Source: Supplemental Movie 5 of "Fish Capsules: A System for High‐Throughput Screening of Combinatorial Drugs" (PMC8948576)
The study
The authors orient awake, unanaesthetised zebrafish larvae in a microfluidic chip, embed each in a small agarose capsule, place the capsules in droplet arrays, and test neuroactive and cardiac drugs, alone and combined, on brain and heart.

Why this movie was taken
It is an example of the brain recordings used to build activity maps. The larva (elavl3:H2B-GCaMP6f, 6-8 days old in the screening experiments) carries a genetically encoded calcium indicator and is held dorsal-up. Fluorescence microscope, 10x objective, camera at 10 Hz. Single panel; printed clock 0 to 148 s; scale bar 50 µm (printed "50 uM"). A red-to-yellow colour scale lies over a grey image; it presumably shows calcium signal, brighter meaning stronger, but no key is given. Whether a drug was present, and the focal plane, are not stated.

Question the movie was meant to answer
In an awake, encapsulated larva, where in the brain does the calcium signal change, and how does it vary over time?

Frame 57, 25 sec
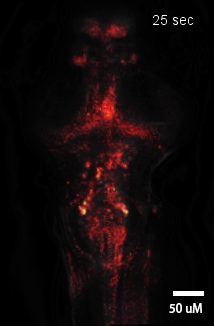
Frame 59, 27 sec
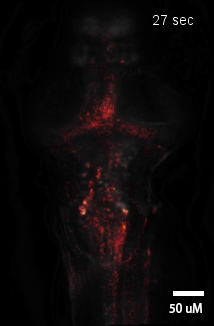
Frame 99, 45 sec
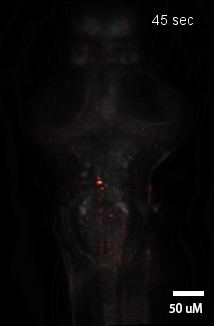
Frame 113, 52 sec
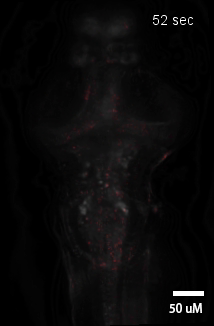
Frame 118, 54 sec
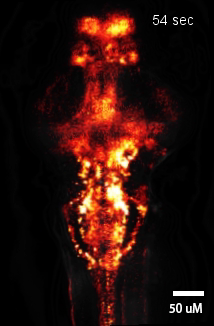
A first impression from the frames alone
One persistently active group is left out of volleys that recruit its neighbour. Seen (earlier notes): the neighbour brightens in large volleys, while the group active at 33-47 s and 116-144 s stays near rest, or keeps dimming at 145 s, although almost all surrounding hindbrain lights up. Inference: it may be inhibited during motor or arousal drive, like a rest-state or pause-type cell, or it may lack that input. Co-activation at 143 s argues against strict mutual exclusion.

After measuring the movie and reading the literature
A long-active hindbrain spot sits out brain-wide bursts
In one fish larva, one spot near the hindbrain midline that can stay bright for 18-30 seconds stayed close to rest in three brain-wide bursts and kept fading in a fourth, while a close neighbour lit up in all four; the display cannot show whether the spot is inhibited or simply not called on.

What cannot be tested comes first: this movie has no raw trace, tail or eye record, atlas position or cell label. It can show that a spot does not brighten, not why.

The larva is quiet except for four brain-wide volleys near 24, 54, 104 and 145 s. Two carry doubled tissue edges, the mark of the animal moving in its gel, so the volleys are probably movement-related.

Two compact spots flank the hindbrain midline six to seven pixels apart. The left, A, is on for about 18 s and again for about 30 s. The right, B, has its own epochs; they overlap in three quiet frames. Their resting grey level is equal.

The observation holds. B becomes a local peak in four of four volleys. A stays near rest in three and keeps falling in the fourth. Of 51 soma-like spots it is the most active at rest and the only one dim in at least three volleys, and it is darker than its surround in those three. The 24 and 104 s volleys are the clean tests, because A had long been at rest. Tissue position changes by about one pixel.

Several measurements narrow it. A rises slightly at 24 and 54 s. One to ten of 51 spots are spared in any single volley. A's co-active satellite does brighten somewhat, so one spot, not a group, is spared. Both of A's switch-offs begin before the volley, by about 4.5 and 0.9 s, and its epochs are not unusually timed.

Inhibition is therefore not shown: the overlay displays only increases, so an inhibited cell and an unrecruited one look alike. The simplest reading is a slow cell lacking, or oppositely tuned to, the movement drive. The right hindbrain is brighter in all four volleys though not in quiet frames; B is on that side and A on the other. Published turning cells opposite a turn decrease, oscillator sides alternate, and some cells change seconds before an eye movement. But many left cells light here, the rhythm is irregular, and turn direction is unknown, so this remains inference.

The source paper does not analyse this; Figures 2, 4 and 6 and the supplement show drug maps, stills and captions. No other movie shows a brain. It is a real but small observation, one spot and four events, most likely a new instance of known persistent, side-biased hindbrain activity. Raw traces with tail and eye tracking over many movements would decide.

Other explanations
1. Active inhibition during motor/arousal drive (pause-type cell), about 0.25. For: lowest mean volley response of 51 spots, most active at rest. Against: 2 of 2 falls start before the volley; small positive change, not a dip, at 24 and 54 s; the overlay cannot show values below rest. Untested.
2. Display or normalisation hides a rise, about 0.1. For: unknown scale, threshold and background handling. Against: A and B have equal grey level (45-46), A reaches 320 at rest, and A fails at 24 and 104 s after long rest. Raw data are needed to close this.
3. Focus or position shift, about 0.05. Against: B and volley texture stay within about 1 px; no obvious movement edges at 24 s.
4. Noise, debris or non-neuronal source, about 0.05. Against: gradual rise and fall, same position in two epochs.
5. B lit only by neighbours' glare: rejected, local peak at 4 of 4 volleys.

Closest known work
Nearest: PMC4841782 (Dunn 2016, passages opened). Same: H2B-GCaMP6f, slow side-biased hindbrain cells in rhombomeres 2-3; the side opposite a turn decreases. Differs: populations aligned to measured turns; here one spot, no behaviour. Left as new: only the single-spot contrast of strong activity at rest with repeated sparing next to a recruited neighbour.
PMC5608914 (Wolf 2017, opened): antiphasic hindbrain oscillator, period about 20 s, tied to gaze. Differs: regular, population level.
PMC8260785 (Ramirez and Aksay 2021, opened): fixation cells and cells ramping seconds before saccades. Differs: eyes measured.
PMC4751628 (opened): rostral raphe neurons fire continuously in dark, inhibited by light. Differs: light, not movement.
PMC6134141 (opened) and PMC13541626 (opened): the passages read do not describe a movement-spared persistent cell.
Eight searches gave no paper on this exact contrast; they match titles and abstracts only.

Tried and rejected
Rejected: glare as B's volley signal; drift as A's absence; A's own preceding activity as the cause (fails at 24 and 104 s); fixed right-left brightness as the whole cause of the side bias. Came out against a special link: circular-shift test, A's epochs contain 1 of 4 volley times, shifts give 0-2 with 1 commonest. Co-active cells elsewhere: only the satellite; other r>0.5 hits lie on the printed clock. Fitted decay times of colour values (0.9 and 1.8 s) not used, scale non-linear. Scale bar not used for distance. Turn direction could not be read. Not runnable: raw traces, cell identity, tail/eye alignment.

